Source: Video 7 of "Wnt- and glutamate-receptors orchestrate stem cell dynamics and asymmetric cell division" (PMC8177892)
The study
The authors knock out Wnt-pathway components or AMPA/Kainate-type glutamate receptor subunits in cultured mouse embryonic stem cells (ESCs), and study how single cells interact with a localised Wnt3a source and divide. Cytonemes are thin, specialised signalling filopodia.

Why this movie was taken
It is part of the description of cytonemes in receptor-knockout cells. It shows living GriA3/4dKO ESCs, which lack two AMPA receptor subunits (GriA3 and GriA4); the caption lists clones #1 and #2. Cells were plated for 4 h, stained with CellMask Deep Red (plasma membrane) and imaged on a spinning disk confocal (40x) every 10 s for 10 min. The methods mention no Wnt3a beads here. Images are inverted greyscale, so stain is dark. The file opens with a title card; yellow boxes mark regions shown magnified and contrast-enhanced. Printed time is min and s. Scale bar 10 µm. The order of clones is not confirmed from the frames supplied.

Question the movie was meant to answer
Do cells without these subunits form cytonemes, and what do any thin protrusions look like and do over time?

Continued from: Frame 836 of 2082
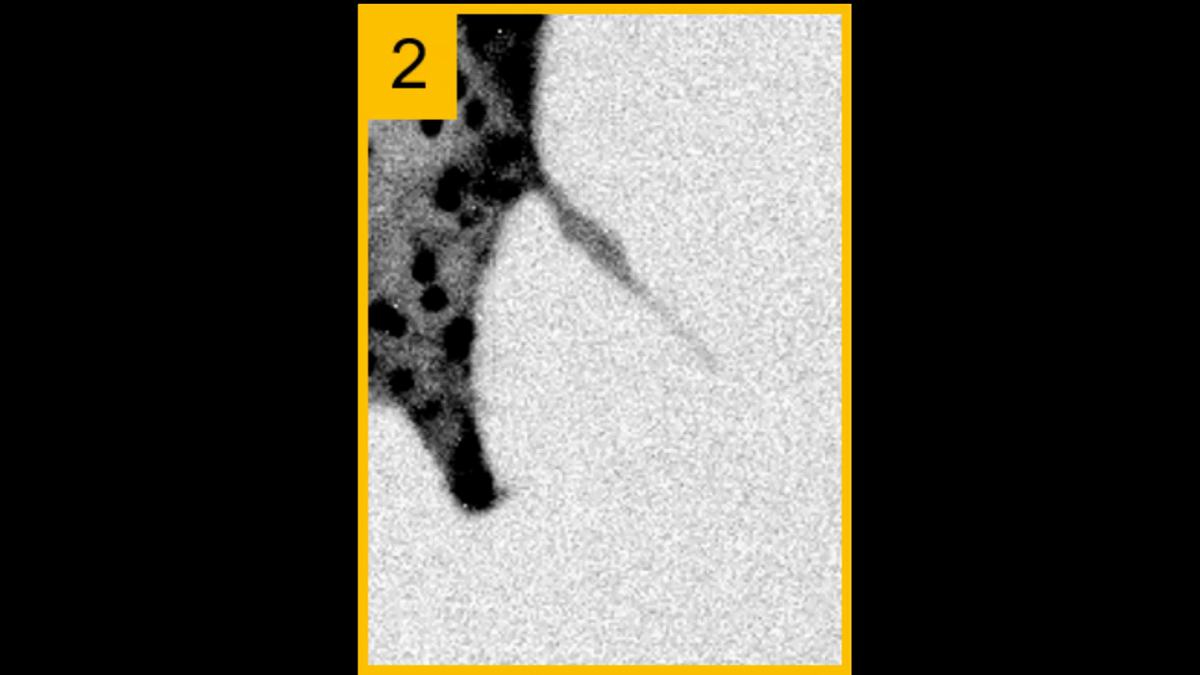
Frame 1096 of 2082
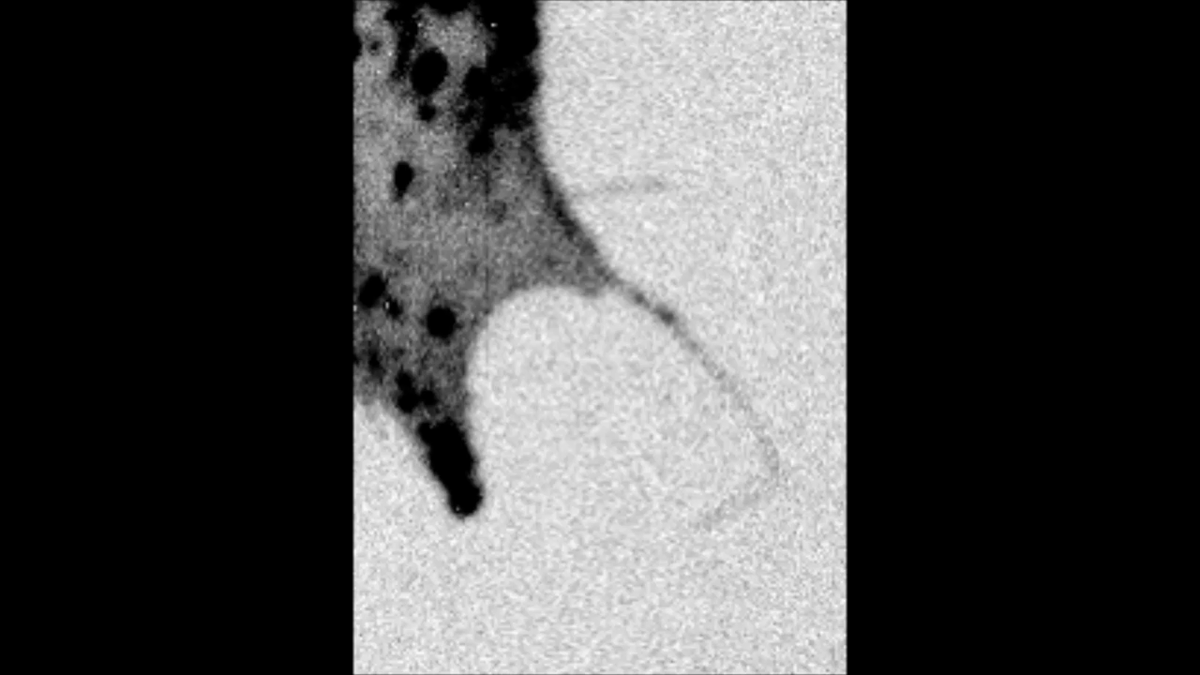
The clone #1 cell grows a flank thread, folds it back, then grows a second one that the first touches and joins. The first thread lengthens from about 14 to nearly 30 µm while its corner stays nearly still, supporting outgrowth over a retraction fibre. Meanwhile its spindle narrows into small swellings along the shaft, so that membrane may feed the lengthening tube.

Near 02:50 the thread bends sharply about 14 µm from its tip end's turning corner back to the base. Over the next 2.5 min the kink drifts some 4 µm toward the cell, as expected if retrograde flow draws in a bundle that is not anchored there. From about 04:30 the base swells into a ruffled lobe, probably branched actin, which sends out a straighter thread growing from about 5 to 16 µm in 2 min. From about 05:50 the first thread's folded tip meets this second shaft and stays against it for over a minute, closing a loop. The first shaft then thickens into a finger while the loop closes, and one thread emerges from its end. The two have probably zipped together, though the membrane stain cannot show fusion.

By 08:40 the lobe has filled out into a sheet, moving the corner about 7 µm outward, with a hooked thread of about 19 µm at its apex and a faint side thread on the flank. Endosomes end up farther back, leaving the sheet almost organelle-free. The body stays put, so this is local remodelling, still possible without GriA3/4.

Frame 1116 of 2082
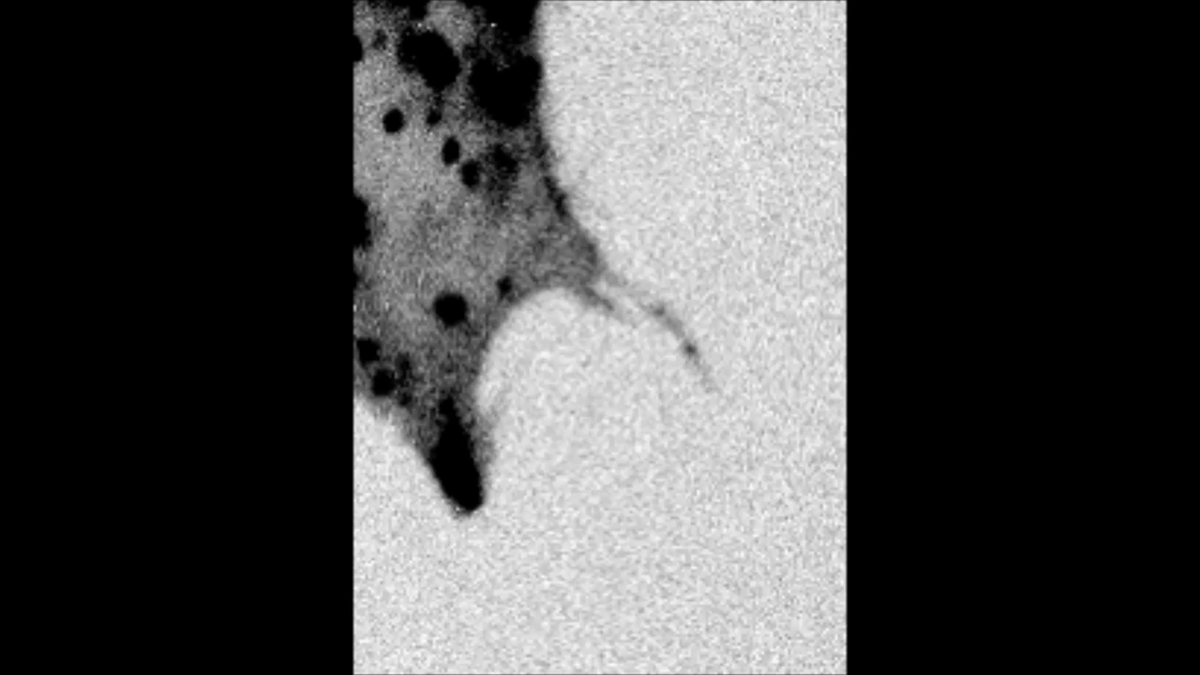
The clone #1 cell now withdraws its flank thread while the supporting corner barely moves, so the shortening is in the protrusion itself. The hook opens first, leaving a smooth arc, and the visible length then falls from about 19 to 8 µm in little over a minute, with about 4 µm lost in the last step. This fits actin retrograde flow and disassembly outpacing tip growth in a thread with no firm distal anchor, though its faint end may also have left focus. A stained swelling sits farther along the shaft than before and stays there as the tip draws in, perhaps surplus membrane gathering on the shrinking tube.

A second short spike, about 3 µm, now projects beside the thread's base, perhaps a new actin bundle or one splitting away from it. The faint side thread is gone. Endosomes move back into the sheet, one close to its rear edge, so its organelle-poor state was temporary. The blunt lower pole tapers and gains a pale veil along one side.

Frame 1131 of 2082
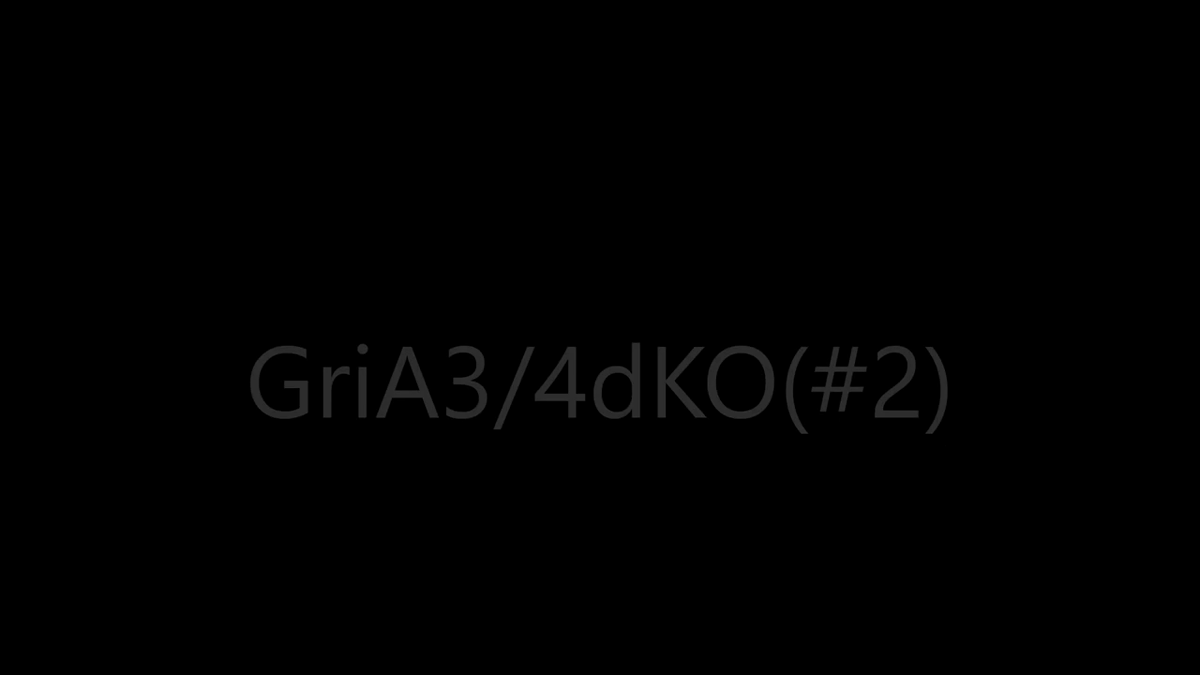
The clone #1 cell leaves the record with its flank thread shortened but not gone, so whether it would have withdrawn fully or regrown is unseen. Clone #2 is announced, but none of its cells is visible yet, so this interval adds nothing about protrusion behaviour.

What clone #1 offers for comparison is one cell, without GriA3/4, that lengthened a flank protrusion, spread a sheet at its base and partly withdrew the thread while its body stayed put. If a clone #2 cell also extends threads from a stationary edge, a quirk of one lineage becomes a less likely explanation for that ability. A difference would be harder to read, because single cells of the same clone can vary in spreading, adhesion and cell-cycle stage. Neither result would show whether the protrusions can sense or handle Wnt.

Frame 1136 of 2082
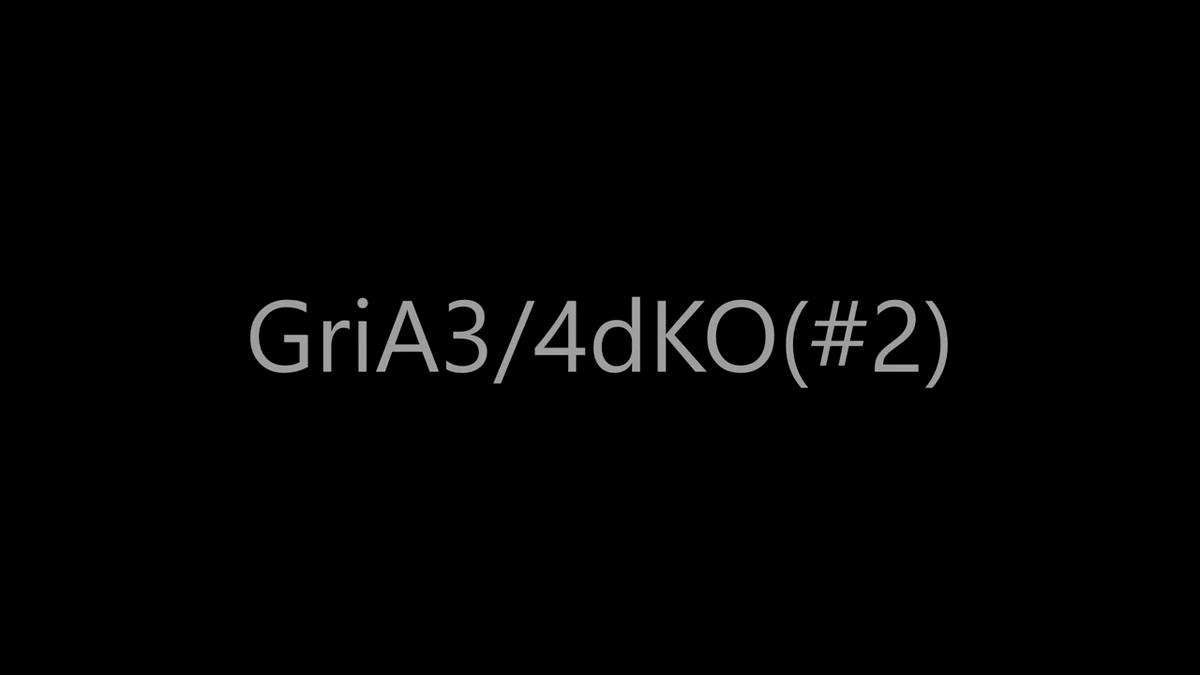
The clone #2 cells are still hidden behind their label card, so nothing new can be said about how they extend or withdraw protrusions, and the comparison with clone #1 stays open.

When one appears, the useful test is whether its threads and sheets change independently. In other cells, filopodial bundles usually depend on tip elongation factors such as formins and Ena/VASP, while sheets depend on Arp2/3-driven branching, and the two compete for the same actin monomers. The clone #1 cell used both, with a sheet spreading at the base of its long thread. A similar pairing in clone #2 would suggest that this actin balance still operates without GriA3 and GriA4, although only wild-type cells could show whether its rates or lengths are normal.

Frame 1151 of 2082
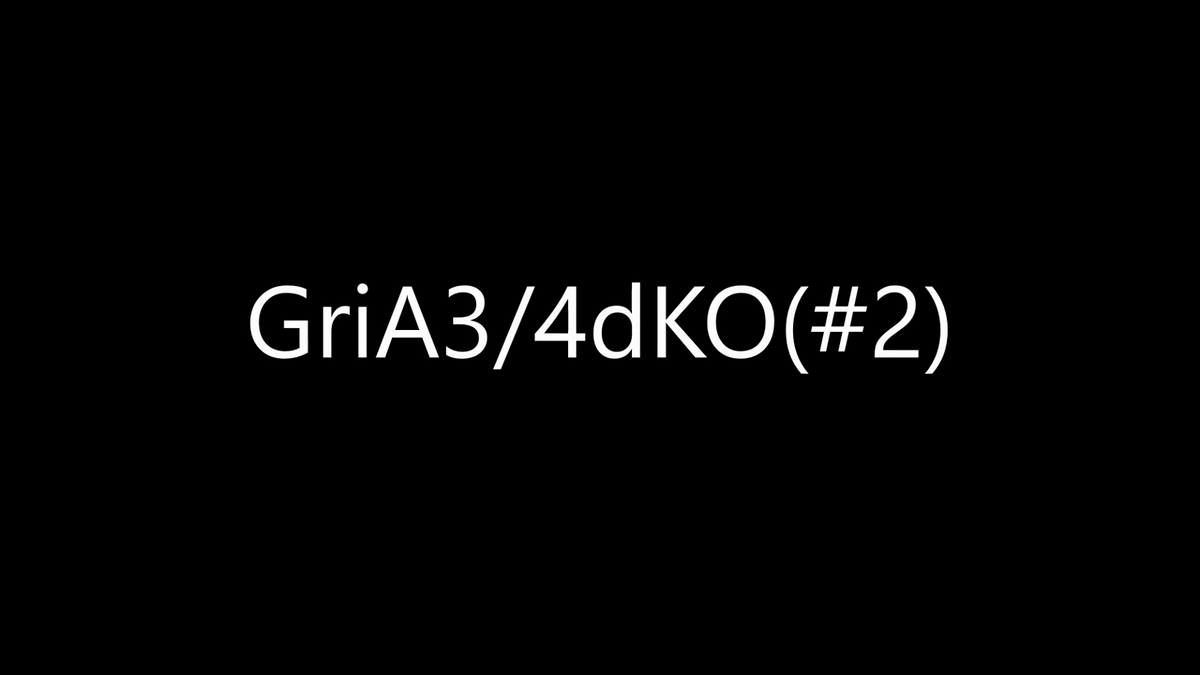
The clone #2 cells remain out of view behind their label card, so this interval says nothing about whether they extend, bend or withdraw protrusions, and the clone #1 cell is still the only evidence.

One point affects how either clone should be read: how much AMPA receptor the parent cells have is disputed. In one mouse ESC line, GluA1, GluA3 and GluA4 transcripts were present and GluA2 was not, but GluA1 and GluA2 protein and currents evoked by glutamate or kainate were undetectable (PMC3847582). In another study, the AMPA/kainate blocker CNQX reduced the calcium transients that follow contact between an ESC cytoneme and a Wnt3a bead, yet left cytoneme formation unchanged (PMC7132109). Thread building that survives the loss of GriA3 and GriA4 would therefore be expected, and would not show whether the later, contact-dependent response is intact.

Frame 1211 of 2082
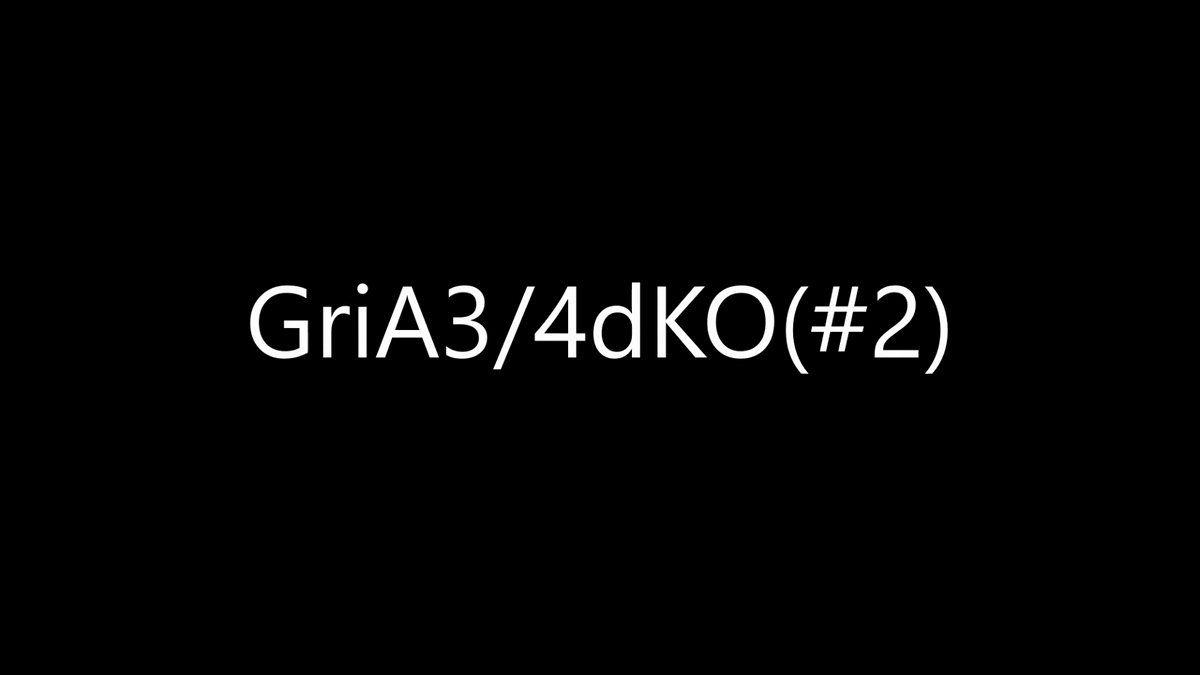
The clone #2 cells have still not come into view, as only their label card is showing, so this interval neither supports nor weakens the idea that ESCs lacking GriA3 and GriA4 can extend and withdraw long protrusions. That conclusion still rests on the single clone #1 cell, which lengthened and then shortened a flank thread while its body stayed in place.

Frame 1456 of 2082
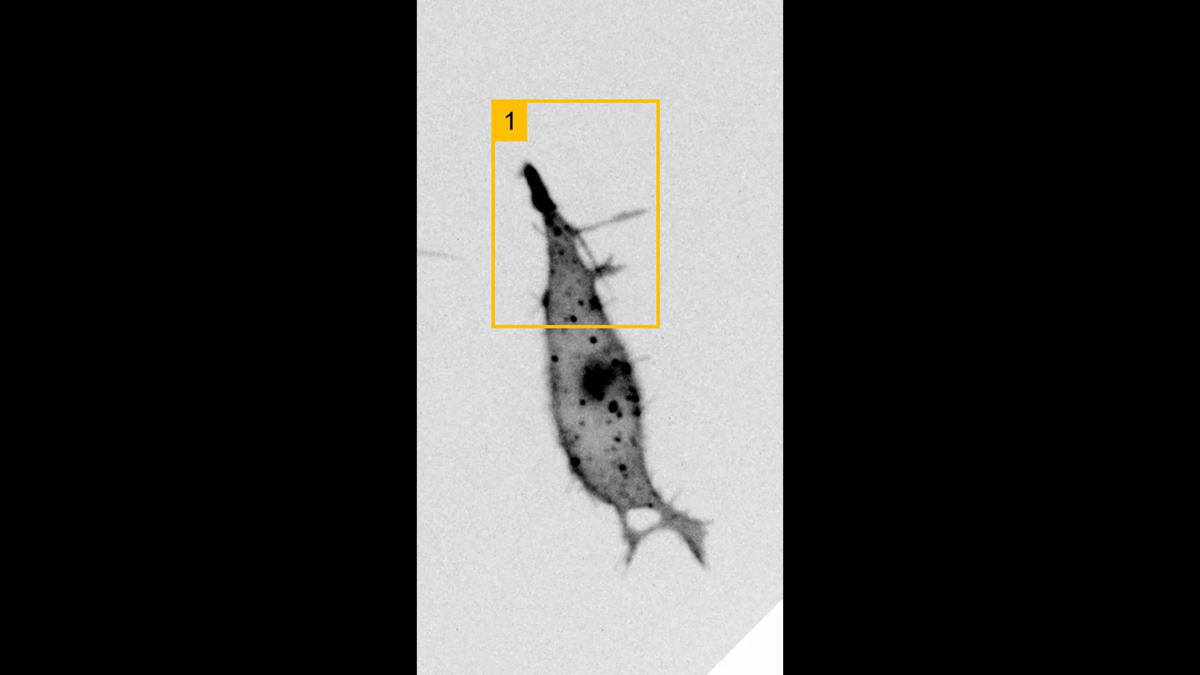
The clone #2 cell also extends and withdraws long, thin protrusions, making a quirk of clone #1 a less likely explanation for this ability. One flank corner makes a series of them: a process of about 12 µm at 02:10 to 02:20 swings toward the neck and is gone by 03:00, new ones appear near 03:50 and 04:30, the last reaching about 13 µm at 05:00, and only a stub remains at 06:50. The adjacent edge stays nearly in place, so repeated filopodial outgrowth and withdrawal fits better than one lasting thread or a retraction fibre. A thread of more than 20 µm beside the neck bends in its outer half and is lost by 05:30.

The forked end remodels too. In the first minute one arm turns into a 14 µm process that sweeps round and vanishes; a thread of about 15 µm or more follows from the same arm by 01:20 and is lost by 03:00, and two long threads later leave the other arm. Some of these appear or vanish between neighbouring images, so swinging in or out of focus probably adds to true growth. Meanwhile the neck thins from about 4 to 1.5 µm behind a nearly stationary, densely stained tip, probably because cytoplasm is drawn back from an anchored end.

The boxed view restarts at 00:00, so its thicker neck and broad, webbed fork are the earlier state, not regrowth. Long protrusions therefore form in both clones without GriA3/4, though Wnt handling remains untested.

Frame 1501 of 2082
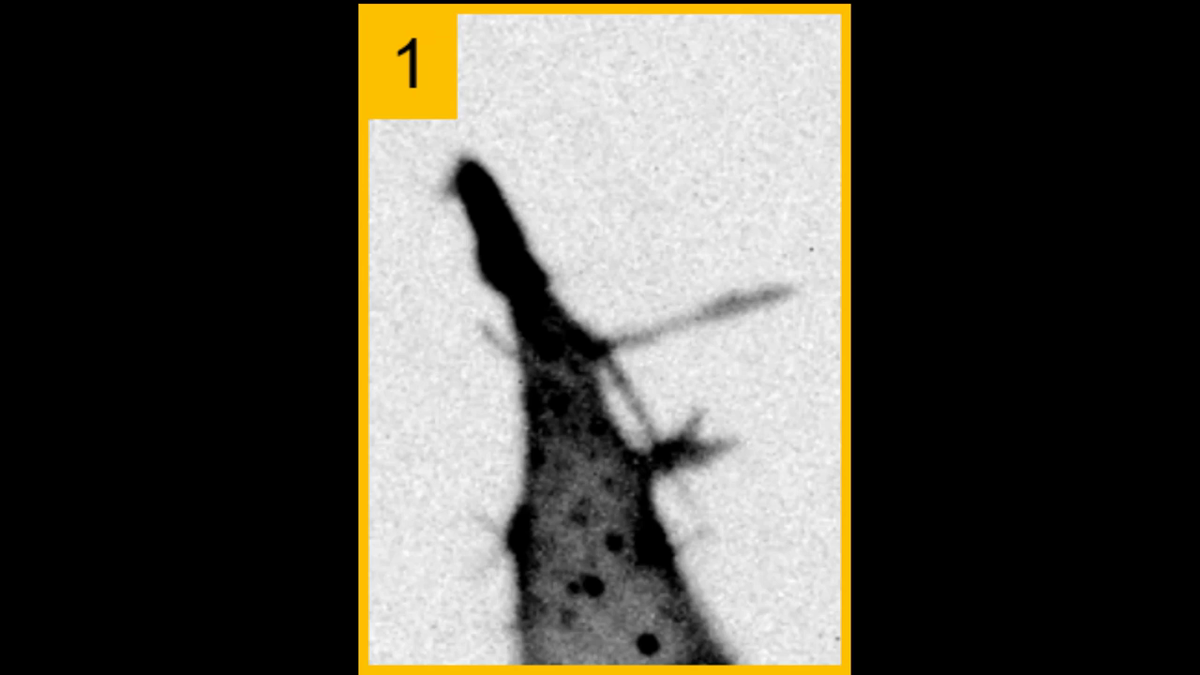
The clone #2 cell has not moved on. The magnified replay shows the same arrangement as the view before it, so it adds anatomy of the neck rather than new behaviour. One thread leaves a pointed corner below the stained tip as a narrow shaft and thickens in its distal half before tapering, much like the spindle on clone #1's flank protrusion. That widening holds no dark endosome, so it is probably a membrane fold or cytoplasm-filled swelling.

A second strand runs from the same corner back to a forked spur on the flank, enclosing a clear gap. It could be a filopodium touching its own cell, or the tensed rim of a sheet that opened a hole, as the window in the forked end also suggests. The spur's separate points probably contain several actin bundles. Fine spikes also radiate from dense cortical patches on both flanks. Which threads grew outward and which are retraction fibres cannot be told from this moment.

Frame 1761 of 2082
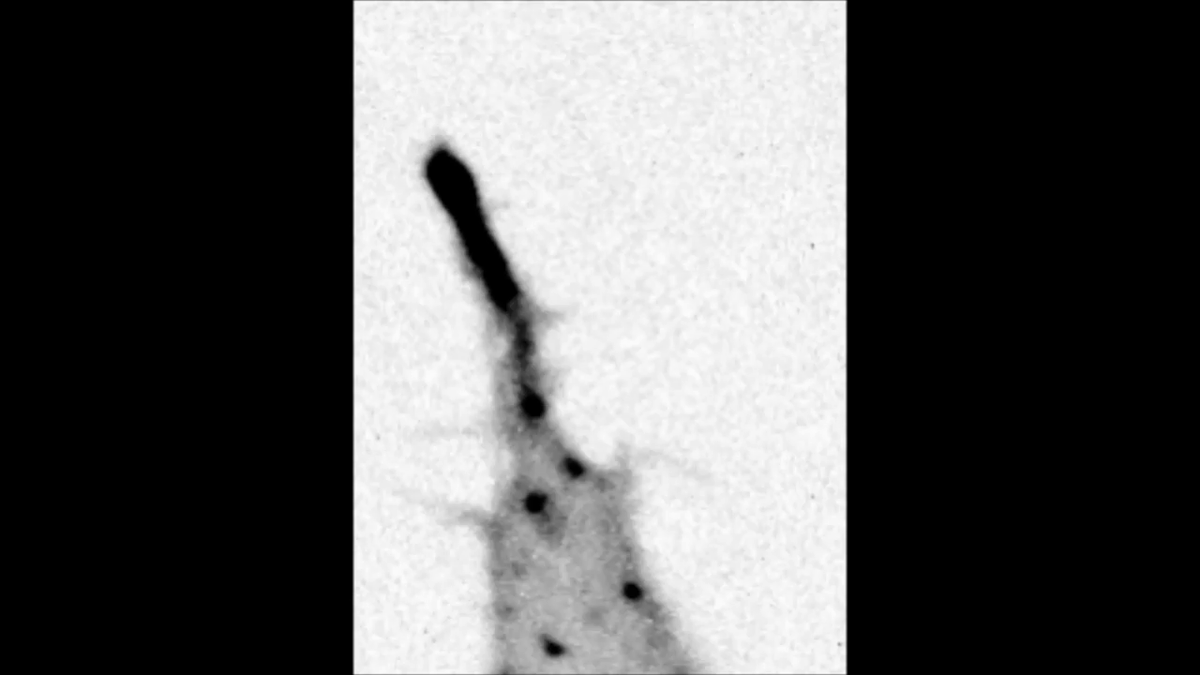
The clone #2 cell keeps its neck thread for about 5 min, and that thread's behaviour suggests an attachment partway along it. The spindle thins as the thread extends past the magnified area from a nearly stationary corner, as in clone #1. At about 00:20 a second filopodium from higher on the neck touches its shaft; the junction slides back to the base and the two merge within about a minute, as if zipping together. From about 03:20 the thread bends some 10 µm out, and the bend stays within about half a micrometre for over a minute while the outer part swings. The outer part is lost first, near 04:50, leaving a straight stretch that ends at the bend and goes abruptly by 05:30. A contact holding the shaft at that point would explain this, although it is not shown.

Lower down, the looped strand merges with the body edge and its gap closes. The forked spur becomes a process of about 9 µm that swings through a wide angle near 01:10 and withdraws; about a minute later the same corner sends out a separate, curved thread of about 10 µm, lost by 05:00, then a small veil, probably branched actin. The opposite flank repeatedly extends and loses threads from one dense patch.

The neck narrows to a thin stalk behind the rounded, stained tip, probably as tension draws cytoplasm toward the body. Stain in this cell fades by more than a third over the recording, so late faint threads are easier to miss.

